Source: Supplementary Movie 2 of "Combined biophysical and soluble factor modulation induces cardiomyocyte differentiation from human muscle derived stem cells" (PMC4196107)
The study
The authors grow human skeletal muscle derived stem cells (MDSCs) in linear 3D constructs of collagen and Matrigel, called artificial muscle tissue, and test how brief cell aggregation and four soluble factors (miR-206 inhibitor, IWR-1, lithium chloride, BMP-4) affect their differentiation.

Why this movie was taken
It is part of the tests of calcium handling and coupling between cells. The tissue is a 4F-AG-AMT construct: MDSCs aggregated for 4 hours in rotary culture, cast into the gel and treated with the four factors. It is loaded with Rhod-2 AM, a calcium dye that is brighter when intracellular calcium rises. Single greyscale panel, live tissue at 37°C; no electrical pacing is described for this recording. The methods give 64 × 64 pixels at 94 frames per second; the file is 320 × 320 pixels, and about half of its frames are repeats, so its playback timing is uncertain. No clock or scale bar is visible in the supplied frames.

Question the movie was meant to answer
Does the calcium signal change over time, and how do any changes compare between cells across the field?

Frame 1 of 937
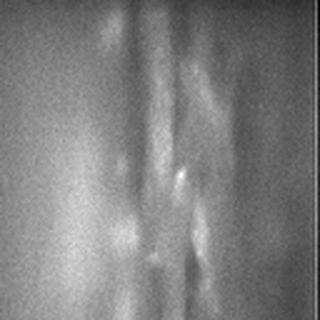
Human muscle-derived stem cells have been built into a strip of artificial muscle, where they spread through a collagen-Matrigel gel and line up with one another. The parallel, elongated profiles here fit that organisation: one long, strap-like cell or bundle of cells runs beside shorter spindle-shaped ones, though the frame cannot show whether any are fused myotubes.

In mature skeletal muscle, depolarisation makes the voltage sensor Cav1.1 open RyR1, releasing calcium from the sarcoplasmic reticulum, and SERCA pumps it back. Mature fibres are electrically isolated from one another, whereas myoblasts and cardiomyocytes can share signals through gap junctions. With no pacing described, the recording asks whether these cells raise calcium spontaneously, and whether they do so together, in sequence or independently.

At this moment Rhod-2 is visible in several cells at unequal levels, with a small, intense spot beside the end of the long profile and a bright spindle-shaped cell nearby. These differences could reflect calcium, but also dye loading, cell thickness or Rhod-2 trapped in mitochondria; the diffuse glow on one flank is probably out-of-focus tissue. One frame therefore gives a baseline for comparison and cannot tell resting cells from cells caught mid-transient.

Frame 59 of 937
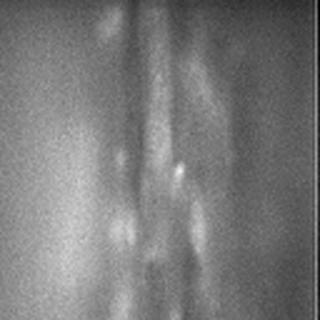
The muscle tissue recovers from a contraction for most of this interval, and a new activation begins in its last frames. Rhod-2 falls fast at first and then more slowly, by about an eighth in the strap-like and slanted cells and by more in the tissue below the strap, until about frame 55. The cells slide back along the tissue's long axis over the same period, mostly by frame 31. Tissue beyond the slanted cell barely dims, so a general dimming is a poor explanation. The fall fits a calcium transient already in progress at frame 1, with SERCA probably pumping calcium back and crossbridges letting go, so that frame was not at rest. Refocusing during the slide adds to the change. The intense spot dims much less, which suits concentrated or compartmentalised dye.

Between frames 55 and 59 the outer flank brightens by about a tenth, and the strap-like cell starts to brighten only at frame 59. Calcium therefore seems to rise on the flank before the focused cells, though a single event cannot establish conduction.

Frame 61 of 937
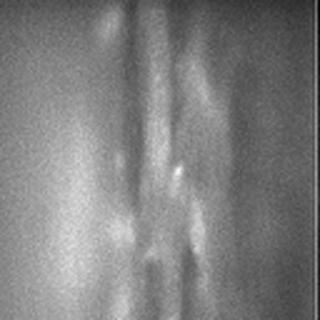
The muscle cells complete the calcium rise that began on the flank. In this step Rhod-2 climbs to its peak in the strap-like and slanted cells and in the band between the slanted and spindle-shaped cells, and climbs steeply in the tissue just below the strap. The outer flank, which had already brightened, gains nothing more, and tissue beyond the band stays dim. That selectivity argues against a change in illumination.

The cells have only begun to move: the group has covered less than half of a full slide along the long axis, and the two-lobed cell blurs as it shifts in depth. Rapid calcium release, probably from the sarcoplasmic reticulum, followed by a twitch would explain this order, because calcium must bind troponin before crossbridges pull. Refocusing still adds to the brightness change. The spindle-shaped cell brightens too, but haze from the neighbouring band overlaps it. The delay between flank and focused cells could reflect conduction or two groups answering one trigger.

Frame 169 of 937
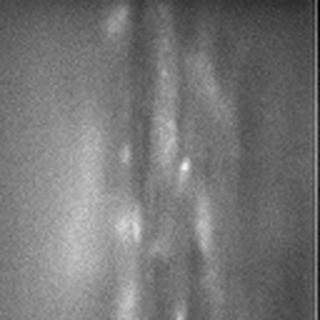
The muscle tissue recovers, activates again and then recovers for longer, so the tissue is beating repeatedly. By about frame 97 Rhod-2 has fallen in the strap-like and slanted cells, though not fully, and the tissue has moved back along its long axis. A second calcium rise begins at about frame 105, some 47 frames after the first, starting on the outer flank and reaching the strap-like cell one step later. Rhod-2 peaks by about frame 111 and the slide by about frame 119; both then reverse to the current frame.

A fast rise, a later twitch and a slower fall fit calcium release followed by reuptake through SERCA. Rhod-2 has lost half its rise about 20 frames after each onset, so reuptake runs at a similar pace in both beats. The small profile and two-lobed cell sharpen as others dim, which is probably refocusing, so motion still contaminates the signal.

The flank has led twice. That hints at conduction, perhaps through gap junctions, but a shared trigger with different delays would look the same.

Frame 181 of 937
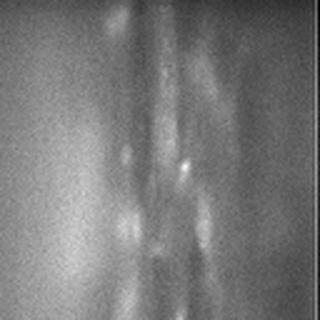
The muscle tissue sits near rest for most of this interval, then may begin a third calcium rise at the very end. Until the last step, Rhod-2 holds steady or fades slightly in the strap-like and slanted cells, and the cells creep only slightly along the long axis. This looks like the slow tail of relaxation, with SERCA probably completing calcium reuptake.

In the final step, the tissue on the flank brightens over a broad area with almost no displacement, while the intense spot and spindle-shaped cell change little. In excitation-contraction coupling, calcium rises before force develops, so brightening ahead of movement would favour a real calcium signal over a motion artefact. The evidence is still one step in blurred tissue, where many cells overlap above and below focus.

If a twitch follows, the sequence gains support. The flank could be activating before the focused cells, but its out-of-focus signal cannot yet establish conduction between them.

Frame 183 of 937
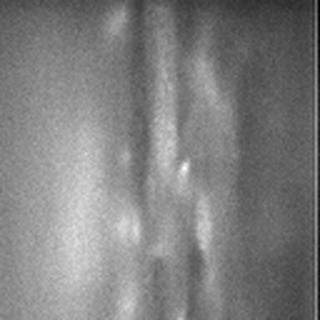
The muscle cells have started a third activation, and this time Rhod-2 rises before the tissue moves far. In one short step, the strap-like and slanted cells and the tissue below the strap brighten. The dim area between the slanted and spindle-shaped cells also fills in as a broad, clearly bounded band, probably a cell or bundle with little signal at rest. The intense spot moves only slightly and stays about as bright, so displacement or illumination alone is a poor explanation. Rapid calcium release from the sarcoplasmic reticulum, probably through RyR, fits better.

The small profile fades and the two-lobed cell blurs, so some refocusing, perhaps from an early twitch, still contributes.

The flank brightened a step earlier and now gains little, consistent with activation reaching the focused cells slightly later. Gap junctions or a shared trigger could explain this near-synchrony, but one step in blurred tissue cannot establish conduction.

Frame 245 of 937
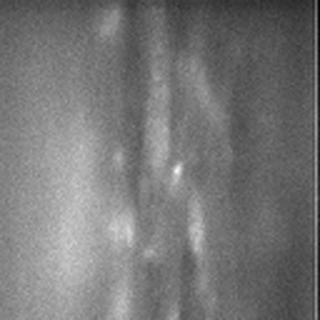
The muscle tissue completes its third activation: a twitch follows the calcium rise, and then both decay. Rhod-2 peaks almost at once, by about frame 185, yet the cells slide along the long axis mainly afterwards, reaching their farthest point at about frame 195. That order fits calcium binding troponin and switching on crossbridges, and strengthens the case for excitation-contraction coupling over a pure motion artefact.

Rhod-2 is already falling while the tissue is still displaced, and by about frame 204 it has lost roughly half its rise in the strap-like cell. The slanted cell, the band and the flank fall with it, while the cells slide most of the way back by frame 214. Calcium reuptake by SERCA probably drives this decline. The intense spot changes less than the tissue around it, again suggesting trapped dye.

Around frame 224 the cells shift sideways and then creep back without a matching Rhod-2 rise, so some motion comes from outside these cells or from passive recoil. At frame 245 the outer flank brightens while the strap-like cell does not, so a fourth activation is probably starting there.

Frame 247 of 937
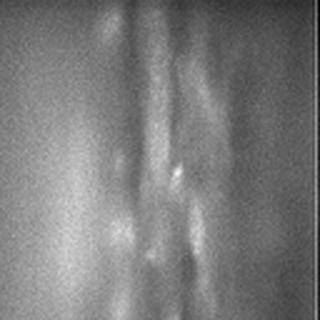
The muscle cells join a fourth activation that the outer flank began one step earlier. In this step Rhod-2 rises most of the way to its peak in the strap-like and slanted cells and in the band between the slanted and spindle-shaped cells, whose outer edge stands out again against tissue that stays dark. The tissue below the strap lags, with only about a third of its rise completed. The spindle-shaped cell brightens too, though haze from the band overlaps it, and the intense spot gains little.

The cells have already slid about half their full distance along the long axis, so this time calcium leads the twitch by less than before. Tissue on the flank, active first, could have begun the pull; the two-lobed cell and small profile blur, so refocusing contributes.

This onset follows the third by about 65 frames, after earlier intervals of about 47 and 75, so spontaneous activity is clear but not regular. The flank has now led in all four onsets. That favours activation spreading from the flank, but conduction through gap junctions and a shared trigger with fixed delays would both fit.

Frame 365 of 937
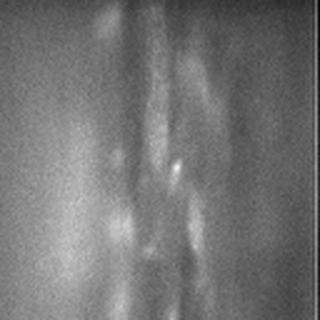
The muscle tissue finishes its fourth calcium transient, then fires and recovers from a fifth. Rhod-2 falls by frame 286 as the cells slide back, but it has not reached its lowest level when the fifth rise begins at about frame 289, first on the outer flank and one step later in the strap-like and slanted cells and the band. By frame 295 all are near their peak, and the tissue makes its largest slide of this interval along the long axis at about frame 301. The intense spot gains little, so a general brightening cannot explain the rise. Rhod-2 and displacement then subside through frame 345, consistent with SERCA reuptake and falling crossbridge tension.

The fifth beat comes only about 44 frames after the fourth, as the second did after the first, and no focused cell has fired again by the current frame. An early beat and then a longer wait is the order seen in the first three beats, so the unevenness may follow a pattern. The flank has again led, but conduction is not separated from a shared trigger with fixed delays.

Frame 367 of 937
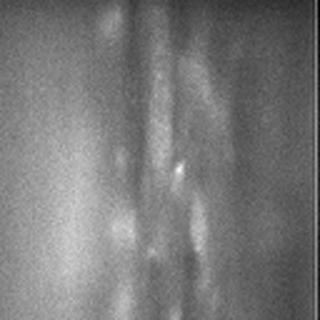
The muscle cells begin a sixth activation, again led by the flank. In this step the outer flank completes its whole Rhod-2 rise, about a tenth above rest, while the strap-like and slanted cells, the band and the strands below have risen only a quarter of the way or less. The sequence seen in the earlier onsets is therefore caught between its two stages, and tissue beyond the band stays dark.

The cells also move together, a short way sideways and slightly along the long axis. Because the flank already has high calcium, its early contraction could pull the focused cells before their own calcium has risen far; passive recoil or tissue outside the field could do the same. Refocusing during this shift probably changes the fine pattern of the two-lobed cell.

A one-step lag from flank to focused cells fits excitation spreading across the bundle. It also fits a shared trigger that reaches two groups at different times, and nothing here shows that the stretch itself triggers the rise.

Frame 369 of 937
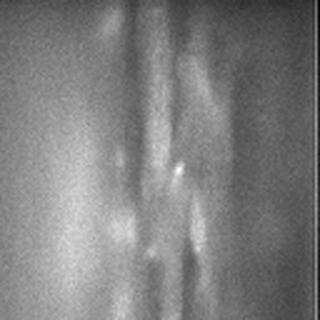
The muscle cells complete the sixth calcium rise: in one step Rhod-2 reaches its peak in the strap-like and slanted cells, the band between the slanted and spindle-shaped cells and the strands below the strap. The outer flank, already high, gains nothing more. One lower strand stands out between gaps that stay dark, and tissue beyond the band does not change, so the rise belongs to certain cells. They have shifted only slightly, so calcium release again leads most of the twitch, although slight refocusing contributes.

The timing now shows a pattern. Intervals so far are about 47, 75, 65, 44 and 77 frames: the second and fifth beats come early, and each is followed by a long pause. First to third and fourth to sixth each take about 122 frames, close to two beats of the unhurried interval. In the heart, an early beat followed by such a compensating pause suggests an extra trigger that leaves the main pacemaker's schedule intact. That is a guess for this tissue. The flank's repeated lead favours spread from one side but does not identify gap junctions as the route.

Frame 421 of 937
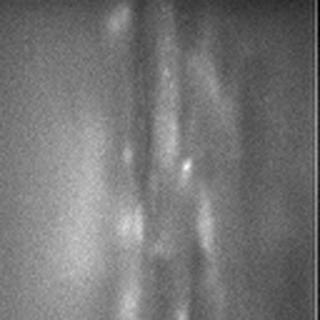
The muscle cells finish their sixth activation with the same sequence as the third: calcium first, then the twitch, then a slower return. Rhod-2 was already high at the start, and the cells stay near their farthest point along the long axis from about frame 375 to 382. They then creep back over several times the rise while Rhod-2 fades gradually in the strap-like and slanted cells, the strands below the strap and the band beside the spindle-shaped cell. Reuptake by SERCA, with crossbridges detaching as calcium leaves troponin, probably explains the shared decline, though the spindle-shaped cell also blurs as the two-lobed cell and small profile sharpen, so refocusing contributes.

Near the end the whole group shifts sideways, as far as a full twitch moves it lengthwise, while Rhod-2 stays low. Similar shifts came late in the second and third cycles, so tissue outside the field may be contracting on its own, or the strip may be recoiling. No seventh rise is visible yet; after the third beat the next came 65 frames later, so if the pattern repeats one would be due near frame 430.

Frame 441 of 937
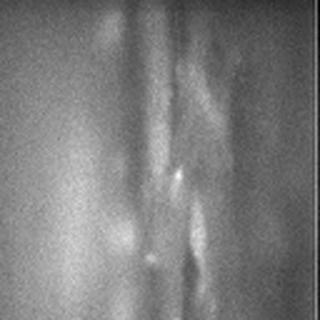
The muscle cells fire a seventh time, close to when the rhythm predicted, and again calcium leads most of the twitch. The group drifts a little farther sideways until about frame 427, with Rhod-2 low. The outer flank begins to brighten by frame 429 while the strap-like cell is still at rest. By frame 431 the strap-like cell and the band are about halfway up, and by frame 433 they and the strands below the strap have peaked. At that point the slide along the long axis is less than half done; it reaches its farthest point by frame 441 as the sideways shift reverses, as expected if calcium must first bind troponin before crossbridges pull.

This onset comes about 63 frames after the sixth, matching the interval from third to fourth beat and supporting a spontaneous pacemaker. The flank leads once more by about one step. The repeated order makes spread across the bundle more likely, though the flank is blurred and a shared trigger with fixed delays is still possible.

The small profile fades, the two-lobed cell merges and a small spot appears at the band's lower end, probably refocusing as the tissue contracts.

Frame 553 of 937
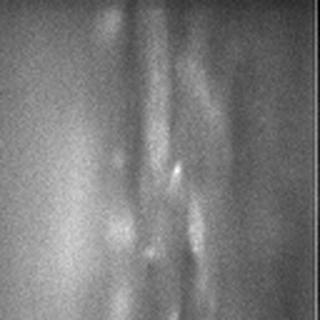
The muscle tissue relaxes from its seventh activation, completes an eighth and starts a ninth at the current frame. By frame 460 the cells have slid back and Rhod-2 has lost about half its rise. From about frame 473 it climbs again, on the outer flank first, and by frame 478 it is high in the strap-like and slanted cells and the band; the strands below peak a step later. The cells are farthest along the long axis at about frame 485 and still displaced at frame 497. By frames 516 and 534 both signals have subsided, fitting reuptake by SERCA and crossbridge release.

At the current frame the flank has completed its rise and the strap-like cell and the band are about halfway up, while the strands below the strap are only a quarter of the way. The small profile fades with a small slide, as at earlier onsets.

The eighth came about 45 frames after the seventh, and the ninth about 78 frames after the eighth. This is the third time that an early beat has been followed by a long pause, and seventh to ninth again spans about 122 frames. The order flank, strap and band, then lower strands also repeats, though conduction is not proved by order alone.

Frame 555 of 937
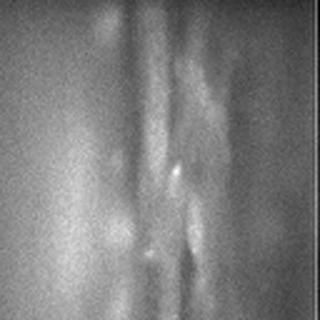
The muscle cells complete their ninth activation, and Rhod-2 again peaks before most of the twitch. In this step the band between the slanted and spindle-shaped cells fills in up to its distinct outer edge, and the strands below the strap, which were lagging, make most of their rise at once and stand out between gaps that stay dark. The flank, already high, gains little. The intense spot changes less than the tissue around it, so local calcium release, probably through RyR, explains the pattern better than a general brightening. The small profile softens, so refocusing still contributes.

The lower strands have trailed the strap-like cell at every onset, by a variable delay, which would fit slower or less secure spread into them. Cells lying at different depths could also mix their signals there.

The timing supports a repeating three-beat pattern: third, sixth and ninth onsets are about 185 frames apart, as are first, fourth and seventh, and the second, fifth and eighth each come early. Sideways movement differs from one repeat to the next, so this is not a looped clip. Interacting pacemaker sites could produce it, but that is a guess.

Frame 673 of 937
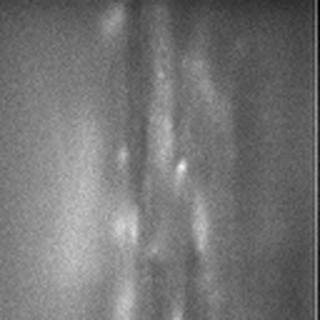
The muscle cells complete the ninth activation, fire a tenth and recover from it. After the ninth, Rhod-2 fades and the cells slide back along the long axis by frame 594. The tenth rise begins at about frame 609, on the outer flank one step before the strap-like cell and the band, and the strands below complete theirs only by about frame 615. The farthest slide comes later, around frame 621, when Rhod-2 is already declining, which fits calcium release leading crossbridge force. The intense spot changes less than its surroundings, again pointing to trapped dye.

By the current frame the signal is low, while the small profile and two-lobed cell have sharpened with refocusing. The whole group has shifted sideways, a movement seen late in some earlier recoveries.

The tenth onset is about 58 frames after the ninth, close to a regular interval. The early beat that the three-beat pattern predicted next, by about frame 664, has not come, so that pattern has broken. A spontaneous pacemaker with occasional early beats fits better. The flank's lead persists, which favours spread from that side without showing how it crosses between cells.

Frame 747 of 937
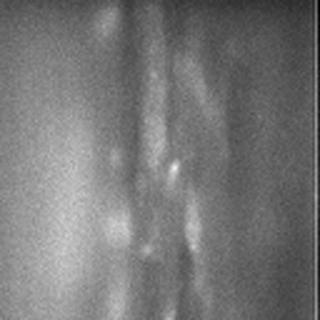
The muscle cells fire an eleventh activation, recover, and begin a twelfth on the flank. The eleventh rise starts at about frame 679 on the outer flank and peaks by frame 685 in the strap-like and slanted cells, the strands below the strap and the flank. Its calcium rise is as large as in other beats, yet the cells slide along the long axis only about a third as far as usual, with the peak near frame 695. They were already displaced far sideways when it began. A pull from tissue outside the field could have opposed or redirected the twitch, but that is a guess. Rhod-2 then declines, and it is still falling at frame 722 after the tissue has come back along its axis, fitting gradual reuptake by SERCA.

From about frame 725 the whole group moves back across the long axis while Rhod-2 stays low, and the small profile fades and the two-lobed cell blurs. Those focus changes therefore do not by themselves show contraction of these cells.

At the current frame the outer flank has brightened fully while the strap-like cell and the band remain at rest. The eleventh beat followed the tenth by about 70 frames and the twelfth comes about 67 frames later, with no early beat between.

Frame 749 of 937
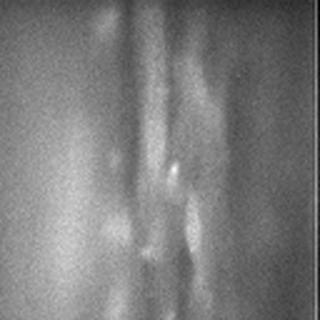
The muscle cells follow the flank into the twelfth activation. In a single step, Rhod-2 rises from rest to its peak in the strap-like cell and in the band between the slanted and spindle-shaped cells, which fills in up to its sharp outer edge, while the strands below complete only about half of their rise. The outer flank, which had already brightened, does not change. Tissue just beyond the band stays dim and the intense spot gains little, so calcium release within particular cells, probably through RyR, explains this better than illumination. The cells have covered only about a third of the slide to come, and refocusing may add a little.

Sideways movement came first, but in the opposite direction to the shifts before the second and third beats, so no fixed sideways pull precedes activation and a stretch trigger loses support.

This onset follows the eleventh by about 67 frames, within the earlier range. Flank first, strap and band next, lower strands last is the order seen in the earlier onsets. Spread from the flank is the simplest reading, although gap-junction coupling has not been tested and a shared trigger with fixed delays would also fit.

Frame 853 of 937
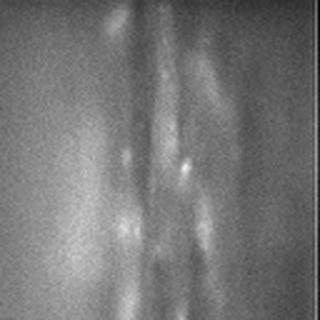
The muscle cells complete their twelfth activation, fire a thirteenth and recover again. After the twelfth onset, the cells reach their farthest point along the long axis at about frame 760, then return by frame 784 as Rhod-2 falls. The thirteenth rise starts on the outer flank, which is complete at frame 799 when the strap-like cell is only a third of the way up. By frame 801 that cell is near its peak, with the strands below still about halfway, and the largest slide comes at about frame 813, so calcium release again precedes most of the crossbridge force. Through frame 853 the signal fades together in these cells, fitting SERCA reuptake, while the small profile and two-lobed cell sharpen with refocusing and the group shifts sideways.

The thirteenth comes only about 52 frames after the twelfth, before Rhod-2 has fallen to its lowest level, and no fourteenth is evident 54 frames later. It looks like another early beat, milder than the second, fifth and eighth. The repeated order still fits spread from the flank or a shared trigger with fixed delays.

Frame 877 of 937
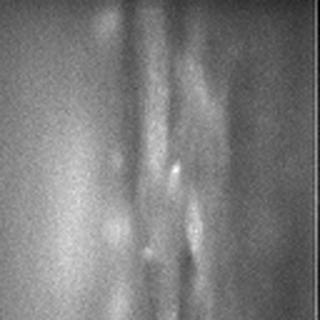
The muscle cells rest, move sideways, then begin a fourteenth activation just before the current frame. Until about frame 871 the group shifts across the long axis while Rhod-2 stays low in every cell followed. The two-lobed cell merges and the small profile fades during this quiet phase, so refocusing explains those changes without local calcium release.

At frame 873 the outer flank brightens while the strap-like cell is still at rest. The strap-like and slanted cells and the band, which regains its sharp outer edge, follow by frame 875, and the strands below complete most of their rise by the current frame. The intense spot gains little. The cells have slid up to half their full distance along the long axis by now, so calcium peaks before the twitch does but overlaps its start.

This onset comes about 75 frames after the thirteenth and about 126 after the twelfth, near two regular cycles. An early beat followed by a compensating pause fits, as around the second, fifth and eighth beats. A separate trigger site causing the early beats is a guess, and uneven playback timing could contribute.

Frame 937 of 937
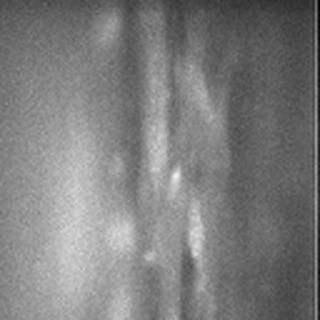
The muscle cells complete their fourteenth activation and fire a fifteenth, and the recording ends during the contraction. After the fourteenth onset, the cells slide along the long axis by frame 887. By frame 907 they have returned and Rhod-2 has dimmed in the strap-like cell, the strands below it and the band, fitting SERCA reuptake and crossbridge release. After a sideways excursion that partly reverses, the outer flank brightens at frame 925 while the strap-like cell is still at rest. That cell and the band peak by frame 927 and the strands below by about frame 931. Most of the displacement follows by frame 937, again placing calcium ahead of force.

This onset comes about 52 frames after the fourteenth, so it is another early beat; the recording ends before any compensating pause could appear.

Across the recording, the same cells repeat calcium rises without described pacing, and the flank leads the focused cells by about one distinct image in all fifteen. The intense spot changes less than its surroundings. This supports spontaneous, coordinated activity that spreads in a fixed order, but gap-junction conduction and a shared trigger with fixed delays remain unseparated.

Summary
The artificial muscle beats spontaneously. Aligned muscle-derived cells raise calcium in quick succession, probably by sarcoplasmic-reticulum release. The tissue then slides along its long axis and recovers as Rhod-2 falls, consistent with calcium reuptake by SERCA and crossbridge release.

Fifteen onsets occur, near frames 59, 106, 182, 246, 290, 367, 430, 475, 552, 611, 680, 748, 799, 874 and 926. A transient was already decaying at frame 1. Intervals range from 44 to 78 frames and average 62. If each distinct image is one 94-per-second exposure, that is about three beats per second, but playback timing is uncertain.

In the strap-like cell Rhod-2 is half-risen about two to three frames before the slide is half-done. Rhod-2 peaks about 4–6 frames after onset and the slide usually at 9–15, when calcium is already falling. Half the calcium rise is usually lost 18–26 frames after onset, occasionally later.

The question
Yes, the calcium signal changes over time. Rhod-2 rises by about 13–16% over resting signal in the strap-like and slanted cells and the band, about 22% in the strands below the strap and about 11% on the flank, while tissue beyond the band changes by about 1%. These values include haze and some refocusing, so they do not measure calcium concentration.

Across the field the cells respond in a repeatable order. The outer flank leads the strap-like cell by about two file frames, one distinct image, in all fifteen beats. The strap-like and slanted cells and the band then rise nearly together, and the strands below follow by a variable delay. The leading edge moves with the tissue, so a camera readout effect is unlikely. The intense spot gains about half as much as its surroundings, so it may only collect their haze; the spindle-shaped cell brightens, but the overlapping band could contribute.

The fixed order favours spread of excitation from the flank, but cannot separate gap-junction conduction from a shared trigger with fixed delays. Mechanical drag alone does not explain bounded brightening of particular cells. Without an untreated control the four factors' effect is untested.

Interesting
First, early beats are followed by compensating pauses. Beats 2, 5, 8 and 13 come 44–52 frames after the previous one and the next takes 75–78, so each pair spans about 121–126 frames, near two regular cycles. The last beat is also early. This could mean a second trigger site that leaves the main pacemaker's schedule intact. The timing is fairly certain, the cause a guess. Recordings over a wider field, with true timestamps, would show whether early beats start elsewhere; within this field they also start on the flank.

Second, the group moves sideways on a schedule only loosely tied to its calcium, with a dominant period near 50 frames against 62 for the beat. The shift before a beat goes one way before some and the other way before others, which weakens a stretch trigger. Neighbouring tissue beating at its own rate is possible. The eleventh beat had a normal calcium rise but only about a third of the usual long-axis slide, while the tissue was displaced far sideways. Wide-field imaging would test this.

Third, spontaneous, spreading beats are unlike mature skeletal fibres, which are electrically isolated and nerve-driven. Earlier engineered tissue from human muscle-derived stem cells also beat spontaneously, expressed connexin-43, contained both synchronised and unsynchronised cells, and mostly stopped contracting in cadmium, a calcium-channel blocker (PMC3984572). An immature, partly cardiac-like coupling is therefore plausible here, so calcium entry may contribute beside store release. Gap-junction blockers, removal of external calcium, and staining for connexins and Cav1.1 or Cav1.2 would help.

